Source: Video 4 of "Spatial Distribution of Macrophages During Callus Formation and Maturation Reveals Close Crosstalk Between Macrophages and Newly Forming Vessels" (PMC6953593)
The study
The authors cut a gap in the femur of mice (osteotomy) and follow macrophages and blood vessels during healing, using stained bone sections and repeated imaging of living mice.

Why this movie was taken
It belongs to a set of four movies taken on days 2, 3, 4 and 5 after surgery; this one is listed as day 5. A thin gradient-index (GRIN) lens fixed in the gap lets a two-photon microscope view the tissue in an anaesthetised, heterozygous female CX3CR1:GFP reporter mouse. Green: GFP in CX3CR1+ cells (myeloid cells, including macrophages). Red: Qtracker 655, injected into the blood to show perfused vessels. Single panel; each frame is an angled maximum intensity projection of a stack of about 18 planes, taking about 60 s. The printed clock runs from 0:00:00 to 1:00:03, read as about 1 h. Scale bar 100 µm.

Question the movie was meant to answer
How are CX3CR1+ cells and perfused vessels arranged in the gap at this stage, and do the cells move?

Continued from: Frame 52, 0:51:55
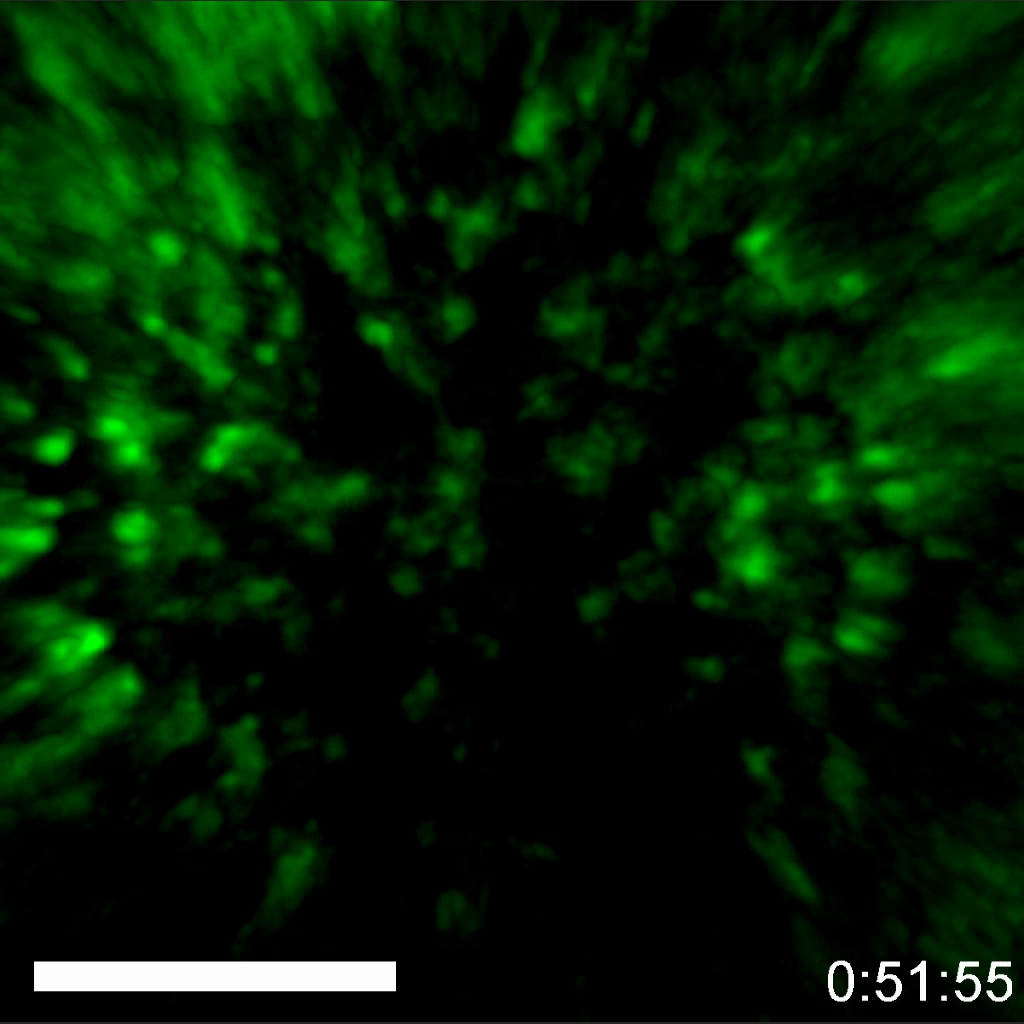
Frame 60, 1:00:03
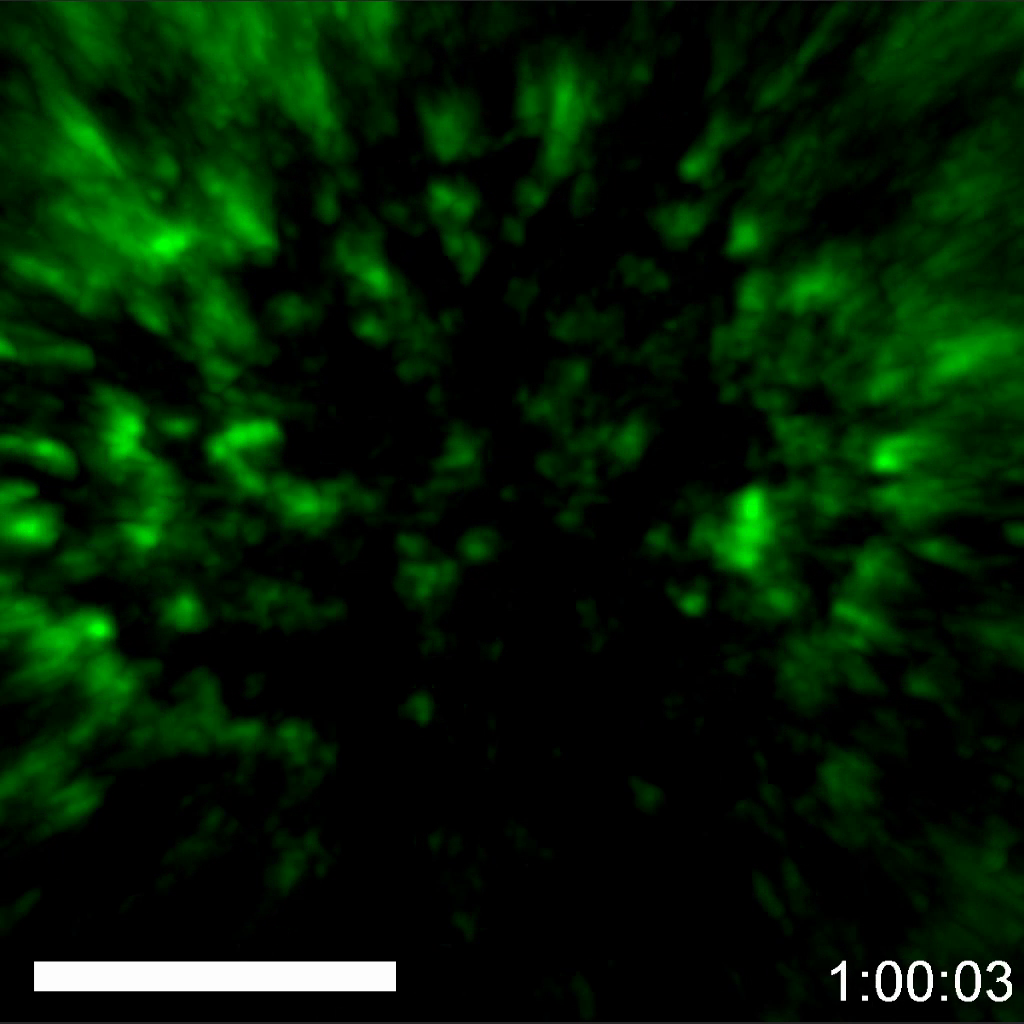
The CX3CR1+ cells finish the hour reshaping and rearranging contacts locally, with no directed journey in these last minutes. Toward the left margin, two bright cells stand about 15 µm apart for several minutes, then are linked by 59:02 into a strand about 30 µm long. Beside them, the bright arc breaks into a lumpy cluster about 20 µm across and ends hook-shaped without leaving its place. Macrophages extending processes and touching neighbours would do this, though overlap in depth could join cells optically.

On the right, the strand's two parts merge into one compact body at 57:00, then form a beaded column about 20 µm long, so my preference for two touching cells is less secure. The small tailed cell in the upper left fades after 54:58, while a cell farther out holds within a few micrometres; such uneven loss fits local movement or a slight tilt in depth better than wholesale drift. Qtracker stays absent, so the vessel arrangement rests on the first half hour.

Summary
Five days after the cut, the gap is normally granulation tissue, where macrophages clear debris and signal while new vessels supply oxygen. Here CX3CR1+ myeloid cells already crowd the gap at 0:00:00, around broad perfused channels and a central haze of fine vessels or leaked tracer. A packed patch about 30 µm wide opens into separate bodies by about 5 to 13 min. Most cells then change shape, join or separate within minutes while staying near the same site, as macrophages probing and adjusting contacts would. A few travel: one advances along the right-hand vessel, a small one moves about 14 µm inward by 8:09, and one in the upper centre moves about 25 µm outward between about 12 and 22 min. The tissue also slides about 10 µm as a whole in the first 13 min, so early turnover is partly tissue shift. Qtracker weakens from the first minutes, first in the haze, remains faintly in the main vessels at 27:29 and is almost gone by 34:36. GFP persists, so tracer loss or weaker detection in that channel is likelier than total loss of light or tissue. The fading does not show that flow stopped.

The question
The movie answers it partly. The 0:00:00 and 13:14 frames show CX3CR1+ cells scattered, in strings and in clusters, both between perfused vessels and overlapping them. Angled projection prevents proof that the overlapping cells touch vessel walls, and after about 35 min Qtracker can no longer report on arrangement. Cells do move: most reshape in place, and a minority crawl about 1 to 4 µm per minute over 10 to 25 µm in the first 22 min. I saw no clear run after that. One-minute gaps, crowding and depth changes prevent reliable tracking, so faster or longer journeys could have been missed and the fraction of travelling cells is unknown. The distribution is therefore clearer than the motility, and true perivascular contact remains unresolved.

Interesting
1. A CX3CR1+ group beside the right-hand vessel occupies nearly the same site throughout the hour, while its shape changes. It could be a stable perivascular niche, or a place that different cells occupy in turn; a cell creeping along the vessel came up against it by about 11 min. Confidence in the persistent site is moderate, in its identity low. Photoconverting single cells and adding an endothelial reporter would test this.

2. Sessile and travelling CX3CR1+ cells lie side by side. The travellers could be newly arrived monocytes that later settle, or a different CX3CR1+ type such as NK or dendritic cells. I am fairly confident of the upper-central run, less so of the shorter ones. Faster, unprojected stacks with sparse labelling and a monocyte or NK marker would help.

3. Qtracker fades within about 35 min. The day-4 movie of the same set loses it similarly, over about 40 min, while GFP stays constant, so the fading is not peculiar to this tissue. Related marrow imaging gave fresh quantum dots before each recording [PMC5735140], which fits clearance, but poorer far-red detection is possible. I am confident of the fading, not its cause. Blood sampling and reinjecting tracer would separate these, and an endothelial reporter would show whether the vessels remain.

